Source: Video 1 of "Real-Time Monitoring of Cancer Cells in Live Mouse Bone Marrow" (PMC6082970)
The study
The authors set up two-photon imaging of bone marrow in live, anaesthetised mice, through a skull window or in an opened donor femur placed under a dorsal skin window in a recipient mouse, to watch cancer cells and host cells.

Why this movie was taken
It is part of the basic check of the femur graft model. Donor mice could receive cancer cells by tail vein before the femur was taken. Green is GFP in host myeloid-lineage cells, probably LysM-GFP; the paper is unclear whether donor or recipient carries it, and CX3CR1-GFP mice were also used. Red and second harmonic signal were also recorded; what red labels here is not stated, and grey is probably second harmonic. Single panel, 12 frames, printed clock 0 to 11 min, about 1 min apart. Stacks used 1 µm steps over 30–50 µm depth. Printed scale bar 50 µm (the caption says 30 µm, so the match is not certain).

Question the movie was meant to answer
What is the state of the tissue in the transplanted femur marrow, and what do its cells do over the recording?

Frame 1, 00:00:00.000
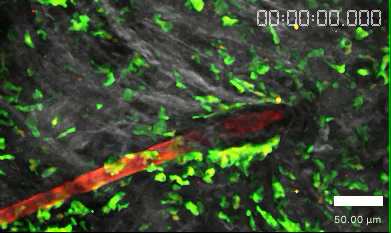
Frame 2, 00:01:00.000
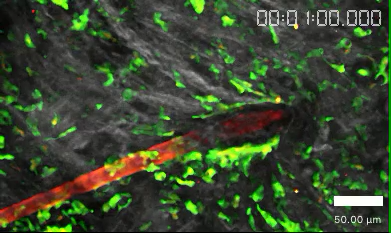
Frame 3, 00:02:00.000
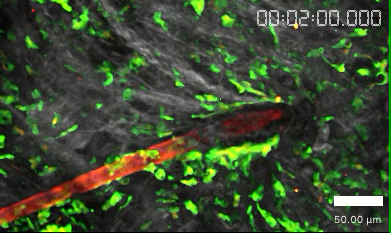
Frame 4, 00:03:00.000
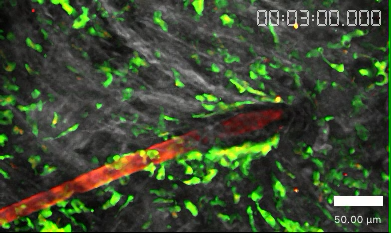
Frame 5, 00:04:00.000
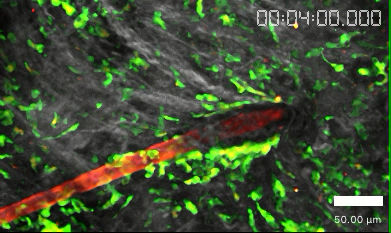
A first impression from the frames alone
The structure fits a hair in its follicle better than a perfused vessel, so the field may be skin. Frames: the straight shaft dims into a tapered, apparently closed end inside a fibre-poor sleeve. Its mottling stays fixed for 11 min, and no branch or flow is seen. Established: hair shafts autofluoresce, follicles sit in sheaths surrounded by collagen, and mouse hair has a segmented medulla that could give fixed internal patches. Inference: the window-side skin, rather than donor marrow, may be in view, which would change how the graft control is read. One frame per minute could miss flow, and a stalled vessel remains possible.

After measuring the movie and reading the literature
A labelled graft blood vessel is probably a hair
The one red tube shown as proof that a transplanted mouse bone joined the host's blood supply has a bright wall, a dark broken core, a closed root-like end and a fixed pattern, so it is more likely a glowing hair than a blood-filled vessel, although no test of its chemistry or blood flow was possible.

No test of spectrum, endothelium or flow could be run, so what follows is a reading of shape in one structure from one field.

The movie shows a straight red shaft crossing collagen-rich tissue and ending in a dim tapered tip inside a dark sleeve, with green myeloid cells moving around it. The first reader thought of a hair. The paper says otherwise: Fig 1B shows the same object with red labelled 'Dextran', and the text uses it to claim intact vascular connections with the recipient's fascia. In name that meets the reader's own refutation criterion, so the pixels matter.

The pattern inside the shaft does not change. After drift correction, its mottling still correlates at 0.81-0.88 over 11 minutes, while moving green cells fall to 0.43 by the same measure. This argues against freely renewing contents, but not against a stalled vessel.

Video S2, a depth stack of the same structure, is the most telling. In cross-section the red is a ring 21-23 µm wide: 43 grey levels at the centre, 138 about 8 µm out. The centre is below 0.6 of the peak in 14 of 23 segment-slices; the other 9 are brighter, 5 of them near-filled where the slice grazes the shaft. A dye-filled lumen should be bright or even at its centre. A hair with a fluorescent cortex and a dark, broken medulla fits. The tip is closed, no branch is seen, and no other red tube lies in a field about 400 µm wide. A 10-14 µm sleeve without collagen signal surrounds the tip. The closed tip is nearest the objective, as expected for a follicle seen from inside the remaining skin (inference).

Hair shafts give red two-photon signal in mouse back skin (PMC9205562), so dextran is not needed. The Methods sections read describe no dye injection.

Several measurements do not help. The dark patches are irregularly spaced, the slope is shallow, red rises from 142 to about 170, and along part of the shaft collagen lies directly on it. A loose hair in the wound therefore remains possible, and a clotted vessel with wall-bound dye is the main non-hair rival.

I put hair at about 85%. That the field is recipient skin follows only if the hair is in its follicle, hence 'partly supported'. The biology is ordinary; what is new is the doubt about one figure. It probably does not show graft perfusion, but it says nothing about other grafts. An undyed window, an emission spectrum or an endothelial stain would settle it.

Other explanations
1. Dextran-filled vessel, as labelled (about 12%, including stalled ones). For: figure legend, round tube, leukocytes along it. Against: dimmest at the centre, closed end, no branch or dyed capillary, frozen mottling. A clotted vessel with wall-bound dye could give a dark core and fixed pattern, but would not show the paper's 'intact vascular connections'. One frame per minute cannot test flow.
2. Loose or damaged hair in the wound (about 20%, inside the hair total). For: collagen and GFP cells lie directly on the shaft at 80-160 µm. Against: the root end keeps a neat sleeve with fibres wrapped round it.
3. Textile or suture fibre (about 3%). For: straight and inert. Against: tapered end with a matched tissue sleeve.
4. Optical or display artefact (<1%): present in two renderings and a figure.

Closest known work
Nearest: PMC9205562 (opened, passages): two-photon/SHG of shaved mouse back skin reports baseline signal in hair shafts with a 605-680 nm filter; same optical phenomenon, no graft and no confusion with a vessel. PMC6082970 (opened): same structure, read as a dextran-labelled vessel. PMC5507025 (opened, passages): SHG treats hair follicles as discontinuities in skin collagen. PMC5506728 (opened, passages): dorsal skinfold chamber, back shaved and depilated. PMC11971313 (opened, keyword search with no match; abstract only): myeloid cells cross hair follicles in dermatitis. Left as new: only the doubt about this one published figure. I found no paper or comment re-identifying it in 7 searches, which cover only openly licensed papers.

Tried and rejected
Regular medulla ladder: spacing irregular, not used as proof. Automatic sleeve width sat at its floor beside the shaft; raw profiles confirm the sleeve at the end and only a partial, one-sided gap on the shaft. Tilt: shallow, slice spacing not stated, no angle claimed. The shadow fixes depth order only; a vessel could cast one too. Flow cannot be tested at one frame per minute, nor spectrum from rendered colours. Extending the doubt to S3's outlined 'vessels' was left open.

